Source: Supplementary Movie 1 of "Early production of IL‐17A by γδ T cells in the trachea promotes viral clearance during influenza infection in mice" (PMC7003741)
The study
The authors infect mice intranasally with influenza virus A/PR/8/34 and examine γδ T cells in the trachea over the first days, using flow cytometry, cytokine measurements, antibody depletion and intravital imaging.

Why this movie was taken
It is the live-imaging part of the work, made by two-photon microscopy in the trachea of living Tcrd-H2BEGFP mice at day 3 after infection. γδ T cells express GFP (green); blood vessels are red (the label is not stated); grey is second harmonic generation (SHG) signal from fibrillar collagen. Yellowish objects are not explained. Z stacks of 40 µm were acquired every 30 s. The first part has two time-lapse recordings (a, b) of 30-45 min, shown as 3D images; the second part has magnified sequences. Drawn outlines probably mark areas magnified later. The printed clock appears to be min:s and may restart between sequences. Scale bar 50 µm in the opening wide view and 15 µm in the closing magnified view.

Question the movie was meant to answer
Where are γδ T cells relative to the blood vessels and surrounding tissue of the infected trachea, and how do they behave over time?

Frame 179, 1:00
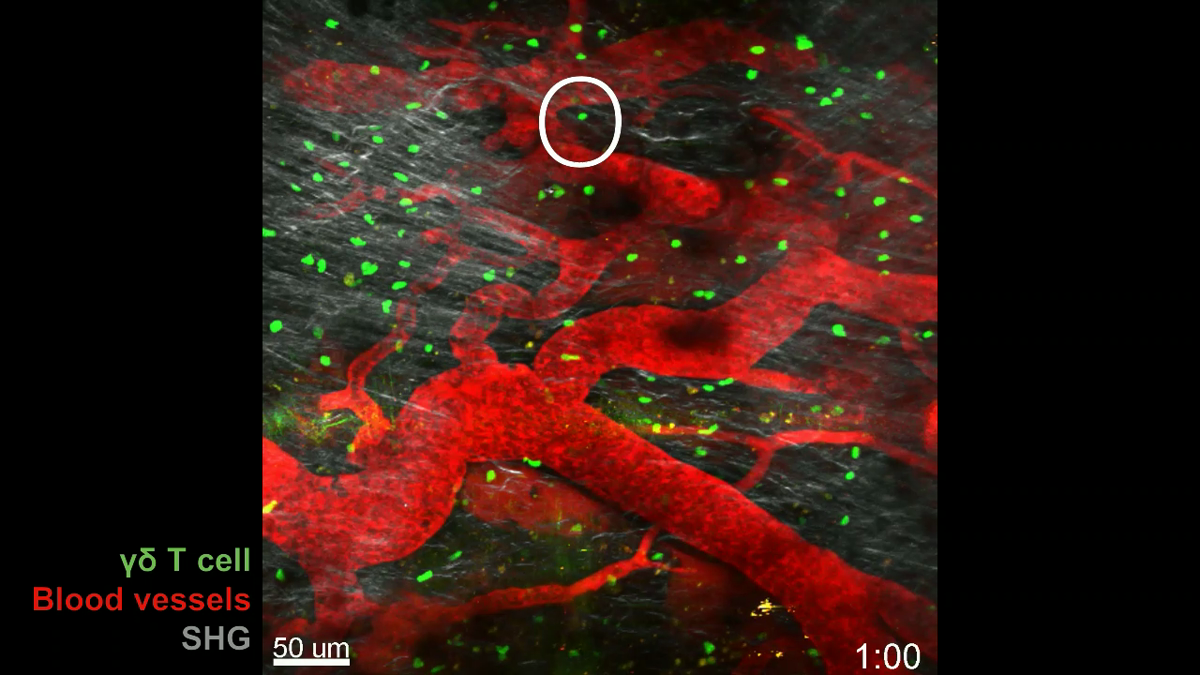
The tracheal wall houses γδ T cells, innate-like lymphocytes that in other barrier tissues release cytokines such as IL-17 or IFN-γ within hours to days, before conventional T cells have expanded. At day 3 of influenza, the virus is typically replicating in the airway epithelium. Beneath that epithelium, vessels supply plasma and leukocytes to a connective tissue bounded by fibrillar collagen. In other imaging of the influenza-infected mouse trachea, the SHG signal came from the outer collagen sheath rather than from collagen just under the epithelium (PMC5028057). The recording asks whether γδ T cells sit in this tissue, cling to vessels or travel in the blood, and whether they patrol or stay put.

At this point γδ T cells are already numerous and widely dispersed. About a hundred GFP-positive nuclei lie mostly singly, with a few pairs, many projecting among the aligned collagen fibres and some beside vessel walls. Most therefore appear extravascular, although cells overlying a vessel could be inside, above or below it in this projection, and cells seen among fibres could lie beneath them. Because the reporter is a histone fusion, it marks nuclei: their compact, rounded or slightly elongated profiles leave the cytoplasm and any protrusions unseen. The broad trunks with irregular branches are probably venules. The outlined cell occupies a collagen-containing gap between vessels. One frame cannot distinguish residents from recent arrivals, or moving cells from stationary ones.

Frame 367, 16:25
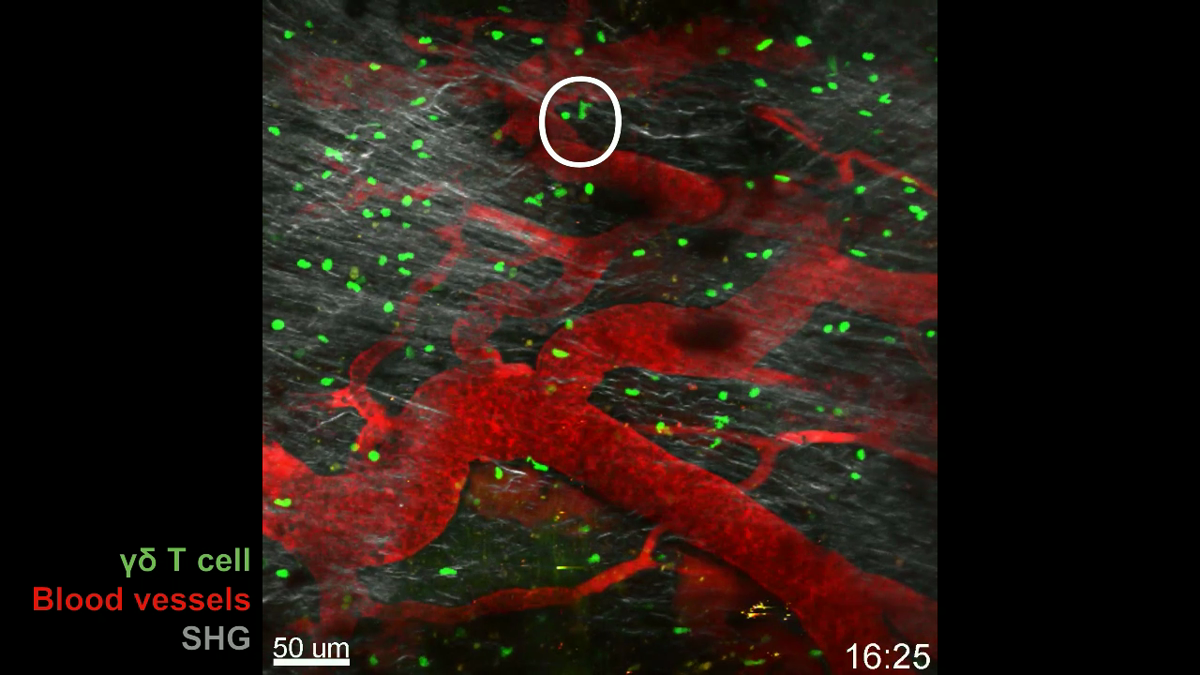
A γδ T cell appears to be leaving a vessel for the outlined gap, while most of its neighbours behave as a mixed interstitial population. At first one nucleus occupies the gap. A second crawls in along the gap's lower vessel margin from about 3 min, stays there, and disappears between 13:30 and 14 min. A third first overlaps the upper vessel at about 5:30, holds its margin for several minutes, and shifts into the gap mainly between 13:30 and 14:30. Now it lies drawn out and irregular beside the rounded original cell. This order fits arrest on endothelium followed by a nucleus squeezing through the wall, although a cell on the vessel's outer surface, or two overlapping nuclei, could project similarly.

Elsewhere the vessel network keeps its layout while nuclei rearrange, so their movement is not simply the tissue sliding. Below the large venule, an elongated nucleus creeps roughly 15 µm, about 1 µm per minute. An elongated one against that venule's wall stays put throughout, perhaps held by adhesion or confinement. None of the cells that can be followed is swept along by blood flow, which supports a mainly extravascular population. Fine vessels fade and return with shifting imaging depth, so a newly visible nucleus is not by itself proof of recruitment.

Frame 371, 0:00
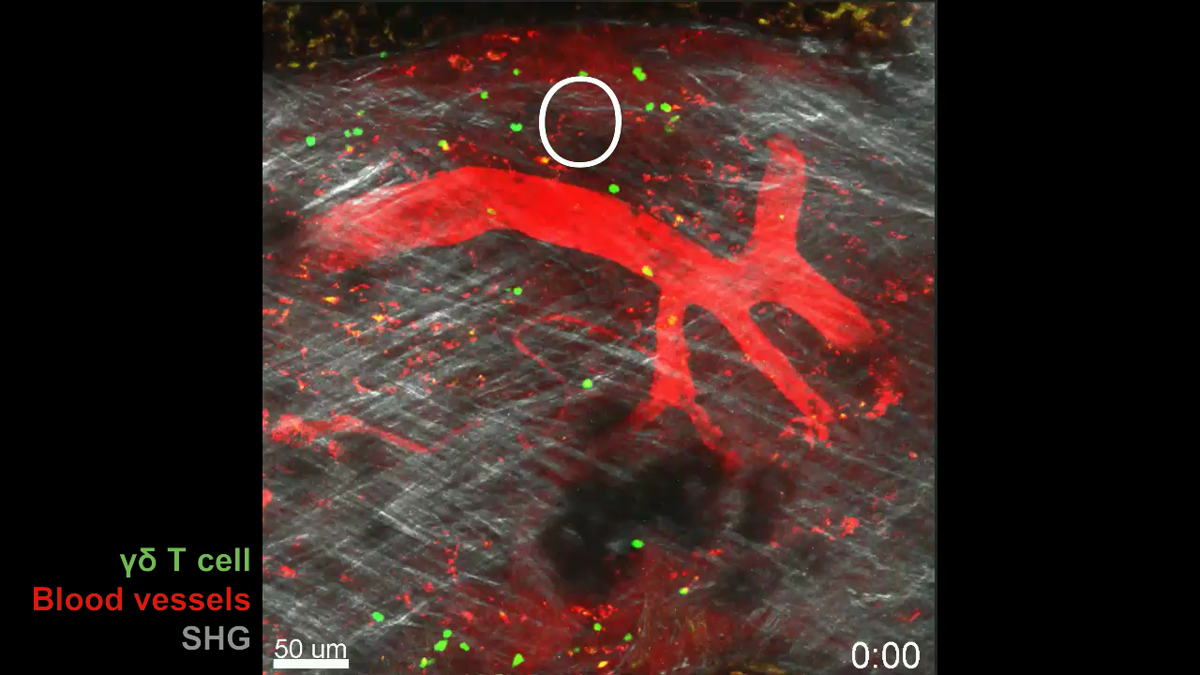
The clock has restarted on a different stretch of infected trachea, so the sparser γδ T cells and new vessel layout reflect local variation, not cells leaving or vessels remodelling. Roughly two dozen clear nuclei, against many dozens before, gather loosely towards two edges of the field, with few in the collagen between. γδ T cells thus seem unevenly distributed through the wall, perhaps following local niches or infection, although sampling depth could also differ.

Most nuclei again lie outside the large branching vessel, one just off its wall. They look rounder than many in the first field, perhaps because these cells are less squeezed or less motile; only later frames can test that. Yellowish bodies on the vessel could be γδ T cells overlapping it or autofluorescent cells.

Small irregular patches of vessel-channel signal are scattered through the matrix. If the label is an injected tracer, these may be phagocytes that took it up after leakage; capillary fragments or autofluorescence are alternatives.

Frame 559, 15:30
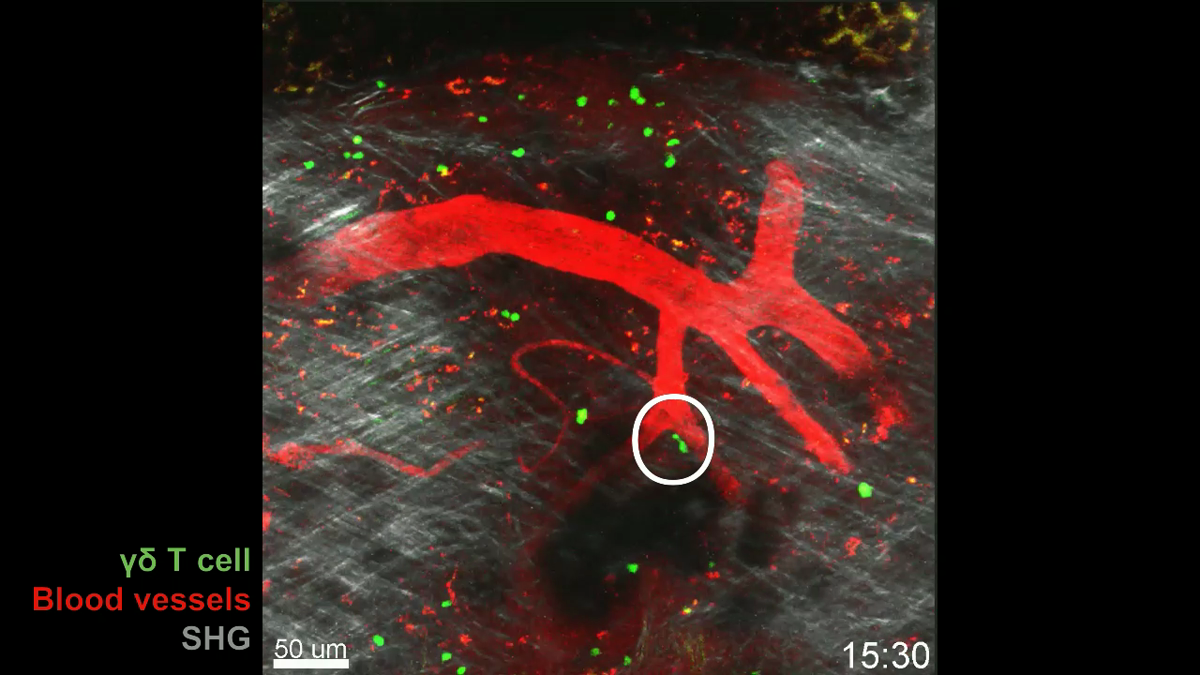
A γδ T cell appears to be leaving the blood at a vessel fork. No nucleus lies there at 2:30; by 5 min one has stopped, overlapping the vessel label. From about 8 to 13 min GFP extends beyond the wall, leaving an elongated, beaded nucleus in the fork's crotch, outside the vessel label. This sequence fits arrest on endothelium, probably through integrins, then squeezing through the wall; the nucleus, the stiffest part of the cell, deforms in a tight gap. A cell crawling off the vessel's outer surface, or two nuclei, is harder to exclude in projection.

Other mixed-signal bodies on the vessels are gone by the next view, so some of the yellowish objects noted earlier are probably circulating γδ T cells. Blood-borne cells may thus add to the interstitial pool.

The rounded nuclei mostly hold position, supporting low motility. Collagen signal fades and a capillary loop sharpens after 5 min, suggesting a depth shift, so nuclei newly visible elsewhere need not be recruits.

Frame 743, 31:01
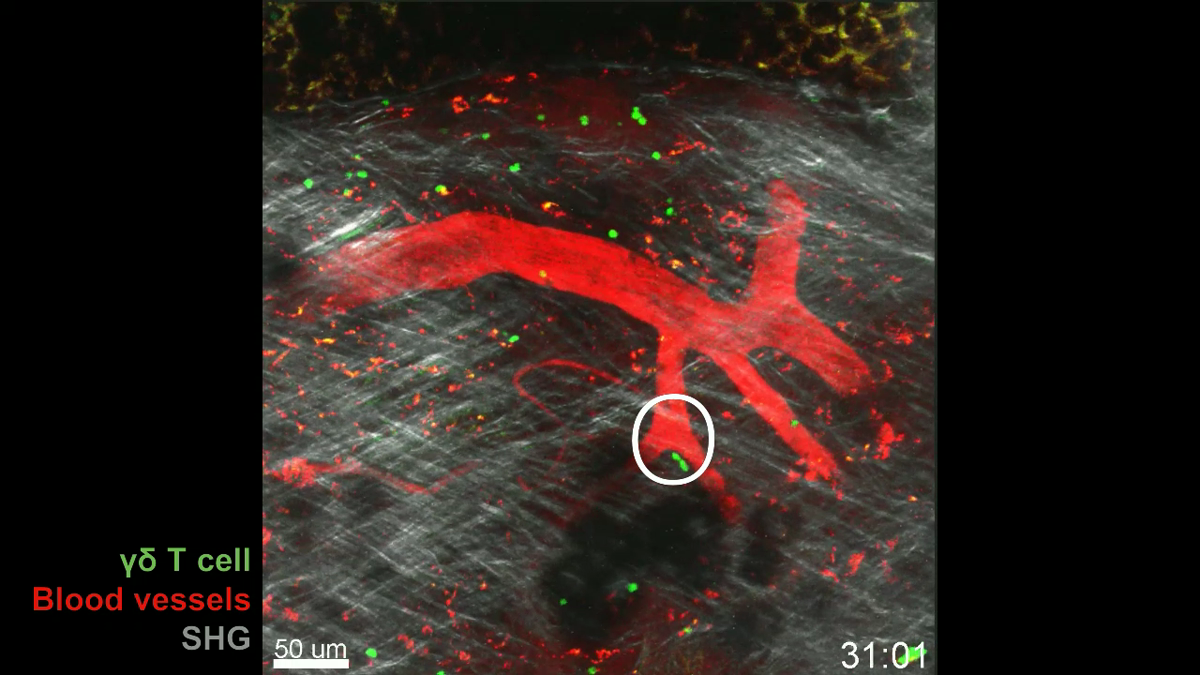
The circled γδ T cell, having apparently left the vessel, stays in the fork's crotch for the next 15 minutes rather than entering the matrix. Its elongated, beaded nucleus shifts only as the vessel does, so this is tissue drift, not migration. It may be lodged between endothelium and the surrounding basement membrane and pericytes. T cells leaving lymph node venules spend about 20 minutes in such a sleeve, though they mostly crawl there (PMC9715433); adhesion to the outer wall would look similar.

Other γδ T cells are much faster, correcting the earlier reading of this field as mostly low in motility. One large, irregular nucleus travels roughly 90-100 µm past the vessel tips, covering about two thirds of that distance by 20:30 and then slowing, as if it met a local stop cue or tighter matrix. Beside the capillary loop, a nucleus holds until 20:00, then can be followed in nearly every frame as it migrates about 100 µm along the edge of the collagen-poor area by 26:30, roughly 16 µm/min, before slowing and dimming. A long rest followed by a rapid run shows that a stationary cell here is not necessarily a sessile one.

On the branch next to the fork, another nucleus advances about 30 µm along the vessel from its tip between 27:31 and 31:01, roughly 9 µm/min, as expected of crawling on endothelium. The rounded cell beside the trunk stays put.

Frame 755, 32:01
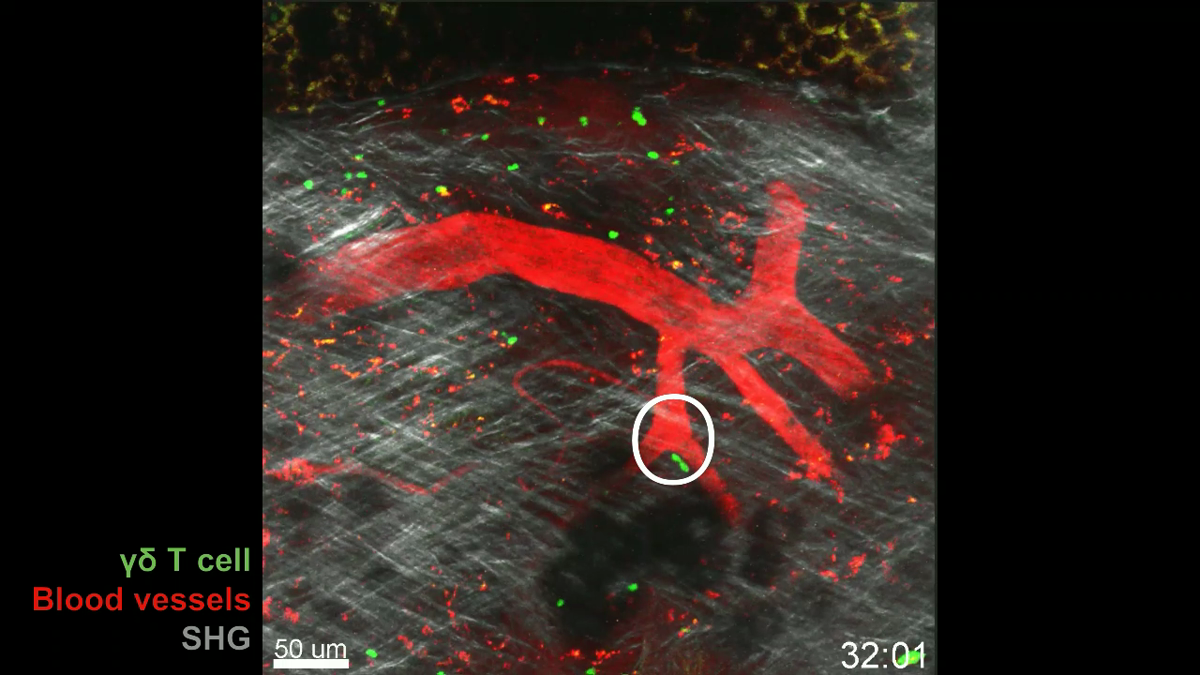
Most γδ T cells in the tissue barely shift over this minute, whereas those associated with the blood come and go, which separates a slow interstitial pool from a fast-exchanging one. On the branch next to the circled fork, the nucleus that has been advancing along the vessel has almost stopped at its margin at 31:01. At 31:31 a nucleus lies about 4 µm further on, now overlapping the vessel label, and by 32:01 none is there. One reading is a γδ T cell that crawled on endothelium for some minutes, slowed, then let go into the flow. Two successive cells would look the same at 30 s sampling. A mixed-signal body on the main trunk also vanishes within 30 s, again as expected of a blood-borne cell.

The circled nucleus keeps its elongated, beaded shape in the fork's crotch, so its hold on the vessel's outer side is far more stable. Contact with the vessel wall therefore probably does not commit every cell to leaving the blood.

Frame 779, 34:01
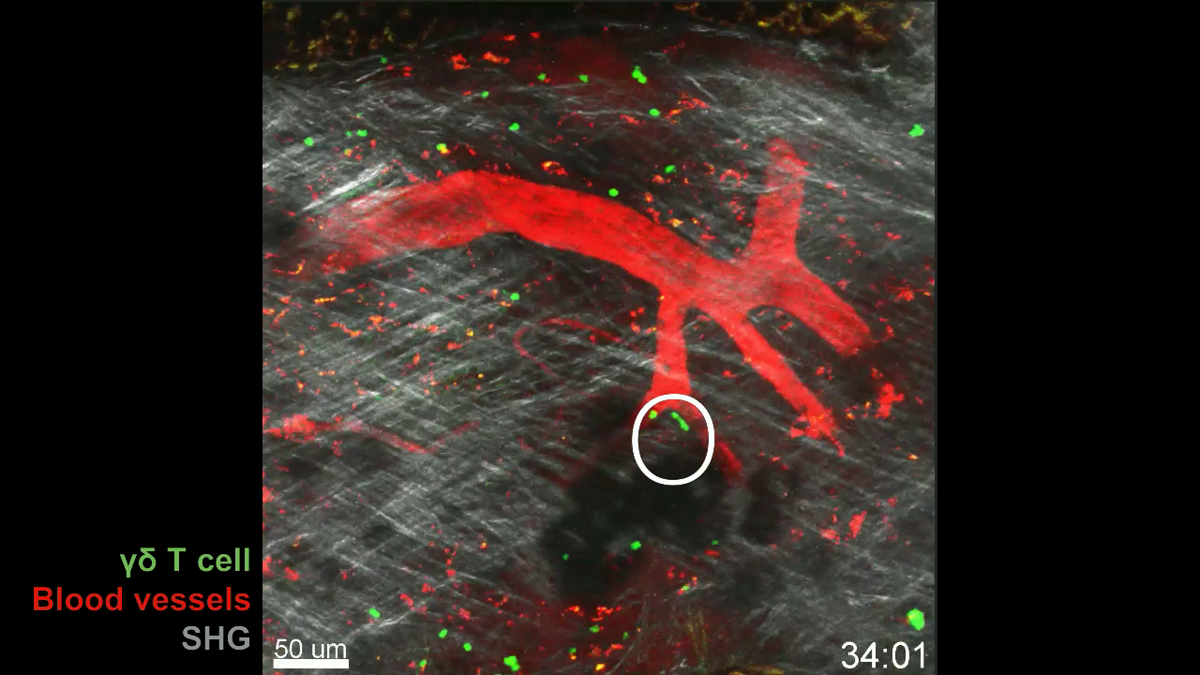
A second γδ T cell has reached the fork, while the first stays in its crotch. By 33:31 a dim nucleus lies along the fork's other arm; by 34:01 it is brighter and roughly 10 µm nearer the junction, overlapping the vessel margin. That is far slower than blood flow but fast for a cell threading through collagen, so it is probably crawling on endothelium towards the trunk, held by integrins. Movement along the outer wall, or two different cells seen in succession, would look similar. If this vessel is a venule, as its form suggests, the cell is heading downstream.

The first cell's beaded nucleus moves only as far as the vessel, so its hold persists. Two cells at one fork may reflect locally activated endothelium or chemokine, though chance is possible.

The whole tissue slides nearly 30 µm and the fork's arms dim as depth changes, so nuclei appearing at the field's edges are not recruits.

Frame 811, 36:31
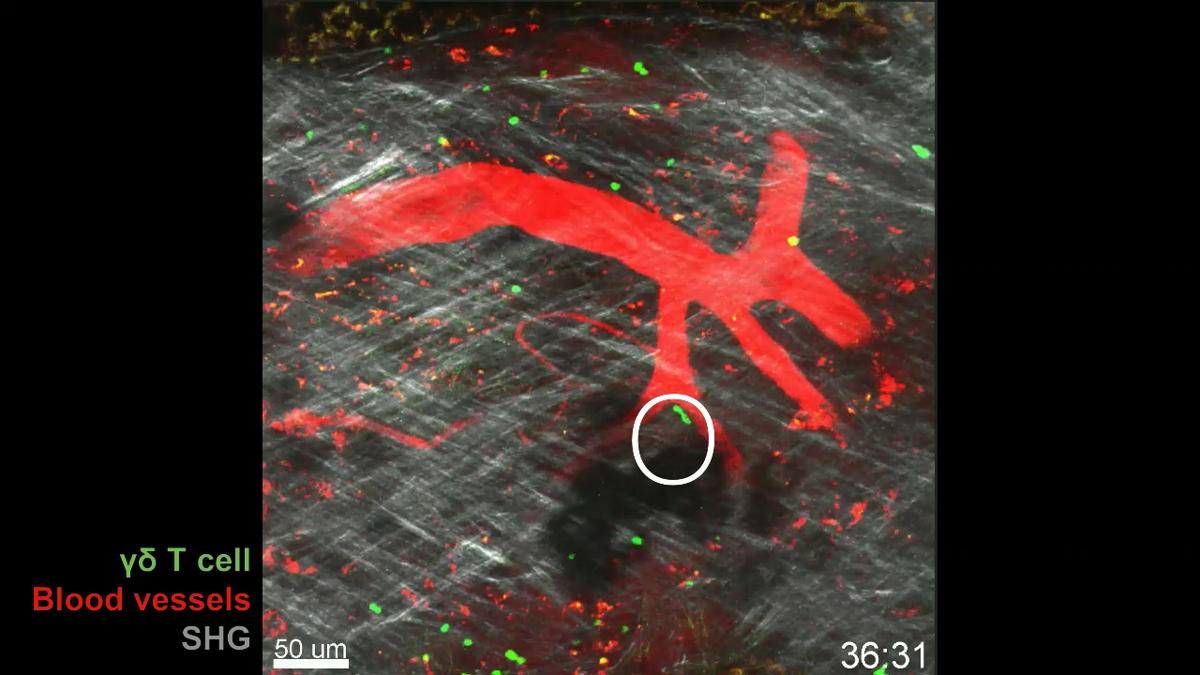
The second γδ T cell seems to have finished a visit to the fork without leaving the blood. It moves about 9 µm towards the stem by 34:31, nearly stops by 35:01, and is gone at 35:31, as if its adhesion to endothelium had released.

At 35:31 alone, about a dozen mixed-signal bodies line the vessel from the top of the stem, some 75 µm beyond the fork, along the main trunk, and all have gone by 36:01. Because each stack builds up slice by slice, one moving cell could be caught repeatedly. If so, it covered over 200 µm within 30 s, roughly 7 µm/s or more, as expected of selectin-mediated rolling in venules. The trail might be the departed cell heading downstream, but a convoy of separate cells is possible, and direction is unresolved. Imaging depth also jumps at 35:31, so fixed bodies at another level could contribute.

Another body, on the upper side branch, stays put from 35:31 to 36:31, suggesting firm arrest. The first cell still holds the crotch, so vessel contact ranges from brief to lasting.

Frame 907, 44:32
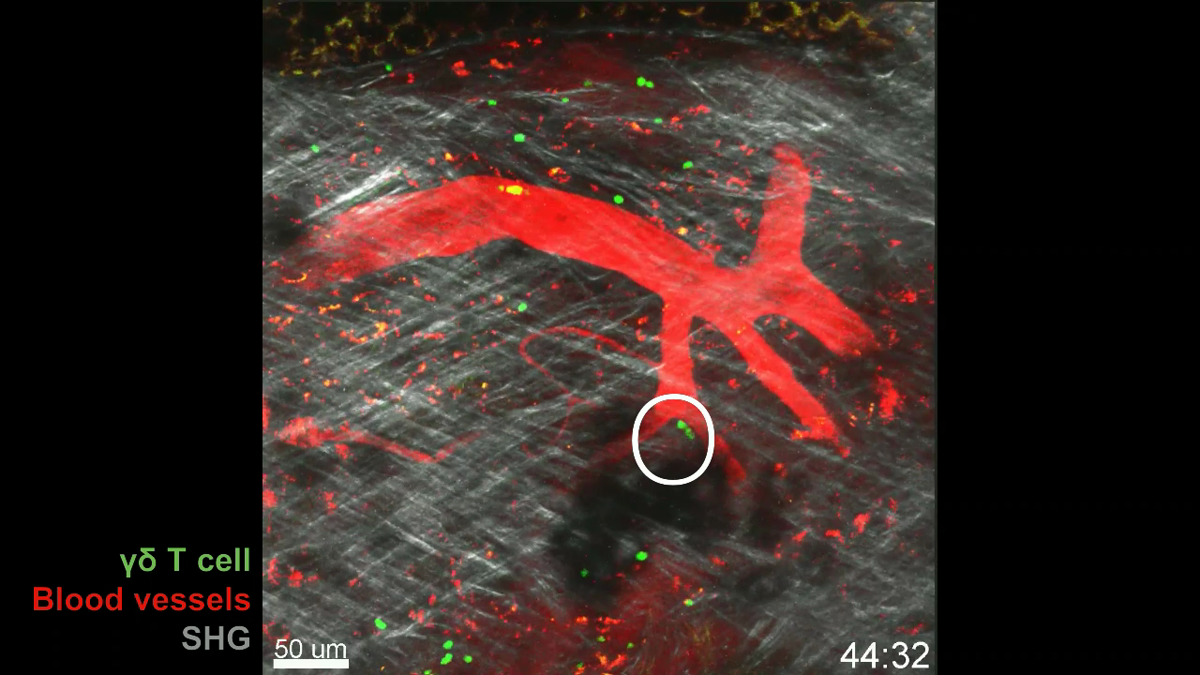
A γδ T cell leaves a stable arrest on the upper side branch and travels along the inner wall of the main trunk while still attached. The body on the branch holds until 38:31, about 3 minutes after it was first seen. By 39:01 an elongated, probably repeatedly captured body lies roughly 20 µm nearer the junction; by 39:31 one sits about 70 µm further along the trunk. From then to 44:32 it covers roughly 100 µm more, usually at 10-20 µm/min with bursts of 40-55 µm/min, while the vessel barely shifts. The sequence fits reversible arrest, a short slip or roll, then recapture and integrin-based crawling, all far slower than blood flow. If the trunk is a venule collecting these branches, the cell is heading downstream. Separate cells seen in turn remain possible, but the orderly advance and the intermediate position favour one.

The circled γδ T cell keeps its beaded nucleus in the fork's crotch, and the rounded cell at the trunk's margin does not follow its passing neighbour. Stable perivascular cells and mobile intravascular cells thus share the same vessel.

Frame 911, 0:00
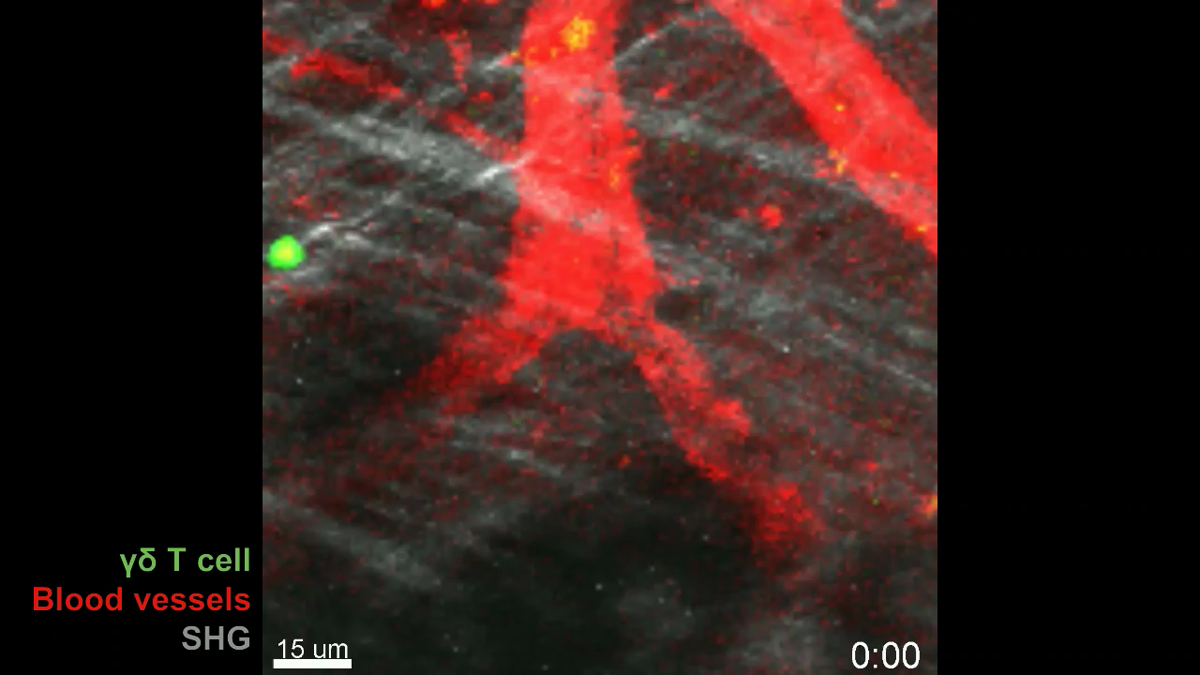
The fork has not yet received the γδ T cell that later lodges in its crotch: the clock has rewound to the start of this recording, so the empty crotch does not mean the cell has left. This strengthens the earlier view that the cell arrived during imaging rather than being a long-standing perivascular resident, though a nucleus outside the imaged depth could be missed.

The fork's roughly 10 µm arms meet a stem nearly 20 µm wide, with no sign of an arterial wall. That suits a small postcapillary venule, the segment where leukocytes usually adhere and emigrate in other tissues. A mixed-signal body about 6 µm across overlaps the stem, roughly 55 µm from the crotch, and may be a blood-borne γδ T cell. If flow runs from arms to stem, it lies downstream and need not be the future arrival.

A rounded nucleus among collagen fibres, over 40 µm from the stem, probably marks an interstitial γδ T cell.

